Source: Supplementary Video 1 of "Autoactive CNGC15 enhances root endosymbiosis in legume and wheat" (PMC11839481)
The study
The authors study how the channels CNGC15 and DMI1 control nuclear calcium in root cells of the legume Medicago truncatula. They image calcium in wild-type and mutant root hair cells, with or without Nod factor, the signal made by nitrogen-fixing rhizobia.

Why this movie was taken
It is the wild-type, Nod factor-treated example; a companion movie shows a cngc15a mutant cell. One root hair cell of a seedling carrying the calcium reporter YC3.6 is shown in a single panel. Nod factor was used at 10⁻⁸ M; whether it was added before or during this clip is not stated. Only the cpVenus (yellow) emission of the reporter is shown, not the YFP/CFP ratio, in pseudo-colour; the paper gives green to red as low to high calcium. Images were collected every 3 s by camera-based fluorescence microscopy; the clip covers about 9 min. No printed clock or scale bar; pixel size not given.

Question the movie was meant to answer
Does the calcium signal in a wild-type root hair cell exposed to Nod factor change over time, and if so where and in what pattern?

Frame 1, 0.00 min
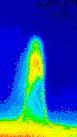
The system is a single Medicago root hair, a tubular outgrowth of a root epidermal cell and the place where the plant first senses rhizobia. When receptors at its plasma membrane bind Nod factor, a relay not fully resolved reaches the nucleus. From other work, DMI1 and CNGC15 channels in the nuclear envelope then release calcium from the envelope lumen and connected ER, and pumps return it, giving repeated spikes in and around the nucleus that CCaMK decodes to switch on symbiosis genes. YC3.6 reports this because calcium binding brings its CFP closer to cpVenus, raising cpVenus emission through FRET. The movie asks whether, and where, that emission changes in a wild-type cell exposed to Nod factor.

At the start, the hair is short and dome-tipped, rising from the strongly emitting epidermis. Its cpVenus signal is highest in a broad mass behind the tip, probably the nucleus with dense surrounding cytoplasm, although no nuclear marker confirms this. The weak area nearer the base, edged by thin brighter strips, is probably the vacuole, which excludes the reporter. Because a single emission channel also depends on reporter amount and cell thickness, this pattern need not mean high calcium; one frame cannot show whether the cell is resting or mid-spike.

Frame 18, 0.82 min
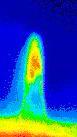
The cell probably makes one weak nuclear calcium release in this interval and begins a second. cpVenus emission in the core of the mass builds over several images to a small peak at 0.29 min and is back down by about 0.4 min, then stays flat until it jumps within a single image between 0.77 and 0.82 min. In other work, Nod factor spikes rise within 1 to 4 s (PMC6539980), so the second jump has the right speed for nuclear envelope channels opening; the first builds too slowly to be sure. Emission also spreads toward the tip early on and stays raised there, so cytoplasm filling the apex probably adds to the first rise.

Meanwhile the strand trailing from the mass along one flank shortens, so the mass ends more bluntly against the probable vacuole, and a small area of stronger signal appears near that edge. Root hairs move cytoplasm and the nucleus along actin, so streaming probably explains this better than local calcium release. The whole root drifts in the hair's direction, bringing brighter, deeper tissue into view, so neither the tip's advance nor the brighter root edge is a cell response.

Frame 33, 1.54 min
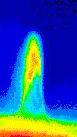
The cell probably completes the calcium release that began at 0.82 min and then makes another. cpVenus emission in the core peaks at 0.87 min and declines over about 10 s to near its resting level, then jumps within one image by 1.35 min, holds for two more images and fades by about 1.6 min. The two peaks are about 29 s apart, and both rise faster than they fall, as expected if nuclear envelope channels open quickly and pumps clear the calcium more slowly. In other work spiking begins about ten minutes after Nod factor arrives (PMC6539980), so if these are Nod factor spikes the signal was probably added before the clip began.

The strand that had shortened now refills, slowly at first and then clearly between 1.30 and 1.54 min, lengthening as a continuous taper from the mass almost to the hair's base. The thin cytoplasmic strip on the opposite flank fades and the probable vacuole reaches farther up beside the mass. This reciprocal change, much slower than the flares, suggests actin-driven streaming and vacuole reshaping rather than a calcium wave.

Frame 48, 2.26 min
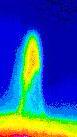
The cell makes one more brief, probable calcium release. cpVenus emission in the core eases to a low by 1.78 min, jumps within about one image to a peak at 1.93 min along an elongated central zone, drops at once and is back to its resting level by about 2.15 min. This flare follows the 1.35 min one by about 35 s, so releases now recur at half-minute intervals, faster than the 50 to 100 s periods typical of Medicago but in keeping with the rapid spiking that often opens a Nod factor response (PMC6539980). The sharp rise and more gradual fall fit channels in the nuclear envelope opening briefly before pumps clear the calcium. The epidermis does not brighten with it, so the lamp is not the cause; without CFP, nuclear movement cannot be fully excluded.

Separately, the flank strand thins midway by 1.78 min and then re-forms as a narrow thread to the base, alongside the probable vacuole. This remodelling continues after the flash fades, so streaming probably proceeds independently of it.

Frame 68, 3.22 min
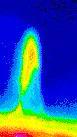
The probable nucleus releases calcium once more, with a weaker rise following. cpVenus emission in the core stays at rest until 2.50 min, jumps within one image to a peak at 2.55 to 2.60 min along an elongated central zone, and is back to rest by 2.70 min. It comes about 38 s after the 1.93 min flare, a little longer than the gaps before it, and lasts only about 7 s at half height. That is brief for a Nod factor spike, whose decline usually takes more than 30 s (PMC6539980), although only one emission channel is seen here and its small tail may be lost. The epidermis stays steady.

At 2.89 min the core rises again to less than half that size, while the mass's tail lengthens and brightens too, so this may be cytoplasm moving rather than a second release. The core then rests to 3.22 min.

Meanwhile the flank strand thins and is pinched almost through by 2.60 min, leaving a cone of cytoplasm at the hair's base while the mass's tail extends toward it. Streaming probably redistributes cytoplasm around the vacuole, and it continues after the flare subsides.

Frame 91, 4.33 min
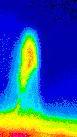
The cell now shows clear repeated release, probably of nuclear calcium. cpVenus emission in the core rises within two images to a peak at 3.42 min and is at rest by 3.56 min, swells slightly near 4.0 min, then jumps within one image to a stronger peak at 4.14 min in a more compact oval and has largely subsided by 4.28 min. These flares follow the 2.55 min one by about 52 s and then 43 s, and both are larger than the earlier ones. The interval now lies near the 50 to 100 s periods known for Nod factor spiking in Medicago (PMC6539980), which fits nuclear envelope channels opening repeatedly while pumps restore the store in between.

The apical cytoplasm brightens with the core and fades slightly later, while the vacuole region and epidermis stay level, so the rise involves the mass and apex rather than the lamp. Neither the root's position nor the sharpness of its edge jumps with the flares, which argues against focus changes, though nuclear movement is not excluded without CFP.

The mass's tail and the flank strand thin and the strand parts by 4.33 min, probably through continued streaming.

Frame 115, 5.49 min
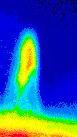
The nucleus, if that is what the core of the mass contains, probably releases calcium once more, on schedule. cpVenus emission in the core stays low through 4.76 min, jumps within one image to a compact oval that peaks at 4.86 min, is at rest by 4.96 min and remains low, with only slight flicker, to 5.49 min. This flare comes about 43 s after the one at 4.14 min, in much the same place and of much the same size, so the cell has settled into a steady pace. Such regularity favours nuclear envelope channels opening and closing as the calcium store is emptied and refilled, over random focus changes. The epidermis only fades slowly and does not follow the flare. The calcium origin remains unproven without CFP.

Meanwhile a faint thread rejoins the parted flank strand at about 4.8 min and then fades again, and the basal cone shrinks. The mass's tail narrows and then abruptly refills just before 5.49 min. Streaming probably draws cytoplasm back toward the mass, on a slower and separate course from the flare.

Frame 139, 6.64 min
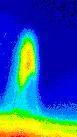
The nucleus, if that is what the core of the mass contains, keeps its rhythm and probably releases calcium twice. cpVenus emission in the core jumps within one image to a peak at 5.53 min and is at rest by 5.68 min, then stays low until another single-image jump at 6.30 min, which fades by 6.50 min. These flares come about 40 s and 46 s after the ones before them, and the second is the largest so far. Each rises in about 3 s, the interval between images, and falls over roughly 10 s, the asymmetry expected when release channels open together and pumps then return calcium to the store. The apex brightens with each flare while the epidermis stays level, so the lamp is not responsible.

The thread trailing from the mass's tail recedes, leaving a blunt end by 6.26 min, then partly re-extends. The probable vacuole presses up beside the mass, whose edge there becomes more stepped. These changes do not follow the flares, so streaming and vacuole reshaping probably continue independently.

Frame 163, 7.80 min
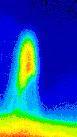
The core of the mass flares twice more at the same pace, which strengthens the case for repeated nuclear calcium release. cpVenus emission there lifts slightly from 6.69 min and holds on this low step, then jumps by 6.93 min to a peak at 6.98 min, the largest of the clip, and is at rest by 7.12 min. It jumps again to a peak at 7.70 min and is already falling at 7.80 min. The flares follow their predecessors by about 40 s and 43 s, and the epidermis stays level with both. The low step before the first might be a small early release that helps trigger the main one, but this is a guess. As each flare fades, a compact oval near the vacuole-side edge stays brightest; because it persists between flares, it may simply be where the reporter-filled cytoplasm or nucleus is thickest, not where release starts.

Small projections of cytoplasm appear at the hair's base around 6.8 to 7.0 min and are gone by 7.12 min. The mass's tail lengthens to 7.70 min with a short thread reaching toward the base, probably as streaming carries cytoplasm back along the vacuole.

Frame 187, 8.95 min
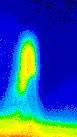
The nucleus, if that is what the core of the mass contains, pauses and then probably releases calcium once more. The 7.70 min flare is over by 7.84 min, and a small rise at 7.99 min coincides with the tail plumping and a faint thread toward the base, so it is probably cytoplasm moving. cpVenus emission in the core then rests until it jumps by 8.71 min, peaks at 8.76 min along an elongated zone and is at rest again by about 8.9 min. The gap of about 64 s is the longest so far and this flare is smaller than the ones just before it, so the pace has slackened; one long gap cannot show whether the response is winding down. Its quick rise and fall match the earlier flares, and the epidermis does not follow it, so the same process of channel opening and pumped recovery is likely.

The faint basal thread disappears and the tail becomes a narrow, blunt lobe, probably through streaming. Overall, this wild-type cell shows repeated, fairly regular core flares consistent with nuclear calcium spiking, though unproven without CFP.

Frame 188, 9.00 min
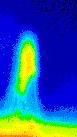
The root hair shows no new calcium event in this last interval, which spans only about 3 s, one image. cpVenus emission in the core of the mass stays at the resting level it reached soon after the 8.76 min flare, so the probable nucleus appears to be between releases when the clip ends, about 14 s after the last peak and well short of the usual interval. The epidermis is steady too.

The mass's tail keeps its length and blunt end, and no thread joins it to the base. The overall reading stands: repeated, fairly regular core flares that fit nuclear calcium spiking, but need the YFP/CFP ratio to confirm it.

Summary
Nod factor receptors at the root hair surface relay a signal to the nucleus. From other work, DMI1 and CNGC15 in the nuclear envelope then release calcium, pumps restore it, and CCaMK decodes the repeated spikes. In this Medicago hair, cpVenus emission is strongest in a mass behind the tip, probably the nucleus and dense cytoplasm, while the probable vacuole lies toward the base. The core of the mass flares briefly throughout the clip: weakly at 0.29 min, then at 0.87, 1.35, 1.93, 2.55, 3.42, 4.14, 4.86, 5.53, 6.30, 6.98, 7.70 and 8.76 min. Each flare rises within one or two images and lasts about 6 to 9 s at half height. Gaps are about 29 to 38 s at first, then mostly 40 to 46 s, with two longer ones of 52 and 64 s. Flares grow until about 7 min and the last is smaller. Over the same period, the cytoplasmic strand joining the mass to the hair's base refills by 2.26 min, parts by 4.33 min, rejoins faintly near 4.8 min and is gone at 9.00 min, probably through streaming and vacuole reshaping.

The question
The movie answers largely yes. The signal changes over time as a train of brief, fairly regular flares, about one every 42 s, centred on the core of the mass. The apical cytoplasm brightens with it; the vacuole region and the epidermis do not. The contact sheets show this best at 4.86, 6.93 and 7.70 min, against rest at 5.10, 7.41 and 9.00 min. Nuclear calcium spiking is the likeliest explanation, because the rises are fast, repeat at a steady pace, and come without a matching change in lamp, root position or edge sharpness. Without CFP or a nuclear marker it is not proven. Nor can one cell without an untreated control show that Nod factor caused it; flaring within the first minute, when spiking usually starts about ten minutes after Nod factor (PMC6539980), suggests the signal was added before the clip.

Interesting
First, the pace is fast and then slows: about 29 to 38 s early, then 40 s or more, against periods of 50 to 100 s typical of Medicago (PMC6539980). Initial rapid spiking is known from other work, so the clip may catch that phase easing, with the store refilling more fully as the flares grow. Confidence is moderate for the slowing and low for the cause. Longer ratio recordings with a reporter in the envelope lumen would test it.

Second, the two longest gaps, after 2.55 and 7.70 min, each contain a small rise about 17 to 20 s after the flare. A partial release might delay the next full one, but both rises coincide with the tail brightening, so moving cytoplasm is an equal explanation. Confidence is low. A nuclear-targeted ratiometric reporter would separate these.

Third, the strand to the base is lost while the mass stays behind the tip, on a course unrelated to the flares. Nod factor might alter actin and so cause this, or it may be ordinary streaming. The loss is clear, its cause a guess. Actin and vacuole markers with mock-treated hairs would tell.

